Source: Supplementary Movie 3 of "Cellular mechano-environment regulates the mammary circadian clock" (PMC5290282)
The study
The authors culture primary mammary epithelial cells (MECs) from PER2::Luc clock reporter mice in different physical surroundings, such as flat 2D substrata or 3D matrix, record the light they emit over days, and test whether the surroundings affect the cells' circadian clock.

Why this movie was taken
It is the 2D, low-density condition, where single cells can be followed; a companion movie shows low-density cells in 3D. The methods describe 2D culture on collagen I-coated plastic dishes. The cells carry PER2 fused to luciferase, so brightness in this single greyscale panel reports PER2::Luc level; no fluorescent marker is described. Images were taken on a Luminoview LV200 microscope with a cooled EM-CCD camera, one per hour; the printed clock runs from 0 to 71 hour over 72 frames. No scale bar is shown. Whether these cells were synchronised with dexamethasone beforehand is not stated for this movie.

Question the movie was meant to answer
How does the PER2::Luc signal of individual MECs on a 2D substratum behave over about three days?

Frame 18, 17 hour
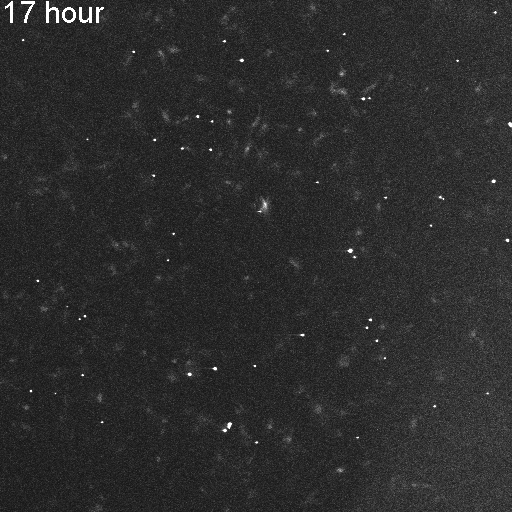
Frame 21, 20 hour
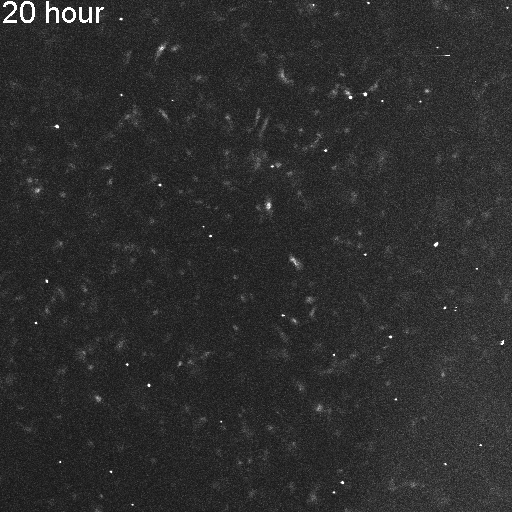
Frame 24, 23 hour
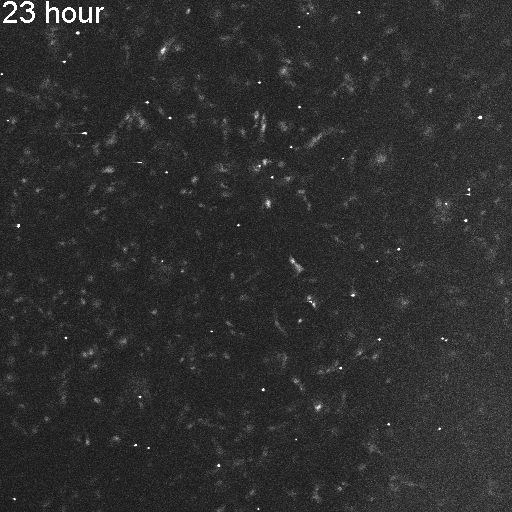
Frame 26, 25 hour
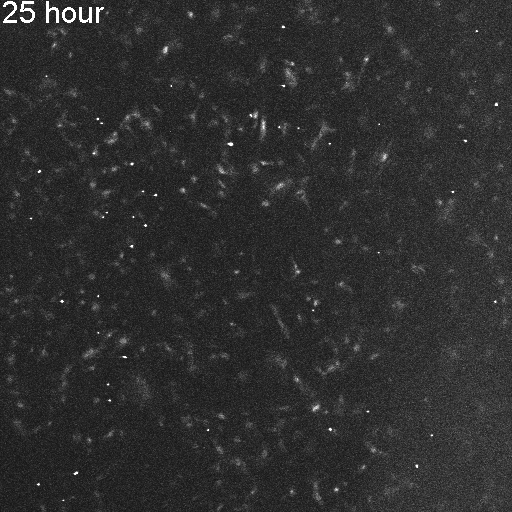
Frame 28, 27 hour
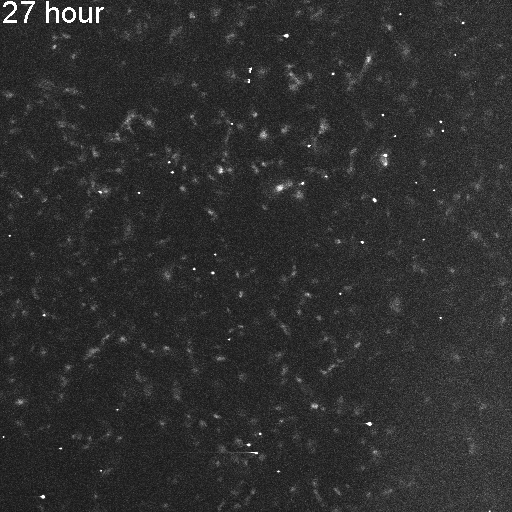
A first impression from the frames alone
Two neighbouring positions may hold cells in near-antiphase for more than two days. Frames: a cell at the left site peaks at about hours 17-19. A cell close to the same place peaks at hours 42-43, and another a little farther up and left is bright at about hours 63-68, near the shared lows. A short distance to the right, a different cell is brightest at about hours 28-30, and a slender cell near that place is clearest at about hour 54. Each site therefore repeats roughly daily, about 10-12 hours apart. At hours 34-39 the right cell fades as its upper-left neighbour brightens, so they are two objects. The out-of-step cells are among the brightest in the field at those times, so they are not simply weak or failing. Inference: adjacent MECs on 2D could hold opposite phases with little coupling, or with repulsive coupling. Sparse, independent clocks would give some such pairs by chance. Identity is not secure, because the cells fade to background between peaks and the later positions are displaced.

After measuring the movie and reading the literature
Two neighbouring mammary cells peak out of step
One bright mammary cell on plastic probably peaked three times at about daily intervals, several hours ahead of its culture and roughly opposite to a cell that drifted past it, but mismatched neighbours were no commoner across this field than chance predicts.

What could not be tested comes first. There is no nuclear label, no cell-type marker, no perturbation and no second 2D movie, so identity is inferred and cause is untested. The single-cell account rests on one pair.

The first reader saw two neighbouring places that lit up in turn, and asked whether adjacent cells hold opposite clock phases because they are uncoupled or repel each other.

The left-hand peaks very probably belong to one slowly drifting cell. It peaks near 19, 43 and 67 hours at similar height and nearly vanishes at 30-31 hours. A spot is found in almost every hour, except around 30 hours, and at 43 and 67 hours it is the only object above 40 units. Unfiltered patches give the same curve.

The right-hand 'site' is not one place. A cell drifts in, peaks at 29-30 hours, passes within about 20 pixels and moves on, probably brightening again, more weakly, at 46-58 hours. The slender cell is a different object.

Against the field, which peaks near 26 and 51 hours, the right cell is only about three hours late; the left cell is the unusual one. Its lead is not fixed. At 0-6 hours it was on a plateau along with the field, and its lows then lead by about 4, 9 and 11 hours. It drifted ahead during the movie. A faster or noisy independent clock would do this; a push by neighbours cannot be ruled out from one cell.

Across the field there is no sign of such a push. Of 78 tracked peaks, 7 come as early as the left cell and 18 as late as the right. Cells within 50 pixels differ by 4.57 hours on average, against 4.61 after shuffling (99 pairs), and 14 of 99 close pairs are at least nine hours apart, against 13.1% of all pairs. Strong implanted repulsion would usually have been found; weak coupling of either sign would not. Lasting opposition could scarcely be tested: only two close pairs had peaks in two cycles, and one stayed opposed. The two cells are also the brightest of the 78, which may be why they stood out.

The simplest account is scattered, cell-autonomous phases. Fig. 6a already plots near-antiphase 2D cells without comment; Supplementary Fig. 7 shows only 3D acini. Phases independent of distance are known for PER2::LUC fibroblasts (PMC3315561), and weak attraction for hepatocytes (PMC3911982). This is a new example of a known behaviour.

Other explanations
1. Repulsive coupling of adjacent cells (about 3%). For: L and R alternate; L's lead rises from about 4 to 9-11 h by the lows. Against: no field-wide excess; L already peaks early at 19-20 h when R is about 38 px away; another cell close to R, Rn at (299,195), peaks near R's time at 28 h. Not excluded if weak.
2. The left peaks come from different passing cells (about 8%). For: near-total fade at 30 h, steps of up to 9 px, no nuclear label. Against: spots in almost every hour, similar heights (78, 82, 75), sole object above 40 units at 43 and 67 h.
3. R's second peak belongs to another cell (about 35%; leaves the explanation unchanged). For: 8 px step, height falls from 105 to 33. Against: a spot present each hour 38-60 h.
4. Optical or filter artefact (under 3%). Against: raw patches agree, opposite changes in the same frames.
5. L is another cell type or a damaged cell with a faster clock (a few per cent, compatible with independent clocks). Untested.

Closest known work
Nearest: PMC3315561 (passages opened). 80 dissociated PER2::LUC fibroblasts over six weeks; distance did not correlate with phase or period, including pairs within 500 microns; authors conclude independence. Same: PER2::LUC single cells on 2D and a distance test. Differs: fibroblasts, longer. Left as new: only that sparse 2D mammary epithelial cells show no detectable neighbour effect in one movie, with low power.
PMC3911982 (passages opened): primary PER2::LUC hepatocytes show weak local coupling that draws neighbours together. Same: primary epithelial cells, neighbour analysis. Differs: dense sandwich culture; such a weak effect would be missed here.
PMC5749732 (passages opened): tracked single PER2::LUC fibroblasts at low density, and SCN cells at two densities with random phases in the sparser one. Differs: cell type, temperature question.
PMC5897718 (searched for single-cell and phase terms, no match): follow-up on epithelial and stromal clocks and matrix.
Antiphase or repulsive coupling search (abstracts only): no peripheral-cell example returned.

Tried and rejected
Filter halo as cause of L's low at 30 h: rejected by raw patches. Fixed right-hand site: rejected. My own first reading, a stable 7-9 h lead with the population's period: dropped, because L's plateau at 0-6 h and its lows do not fit. Local synchrony and repulsion: permutation tests at 8-30, 8-50, 50-80, 80-120 px and mutual nearest neighbours, none significant, with measured power. Persistence of mismatched pairs over two cycles: 8 cells and 2 close pairs, too few. Automatic linking split both key cells at their lows, so guided tracking was used. Frame duplication and background drift: none.

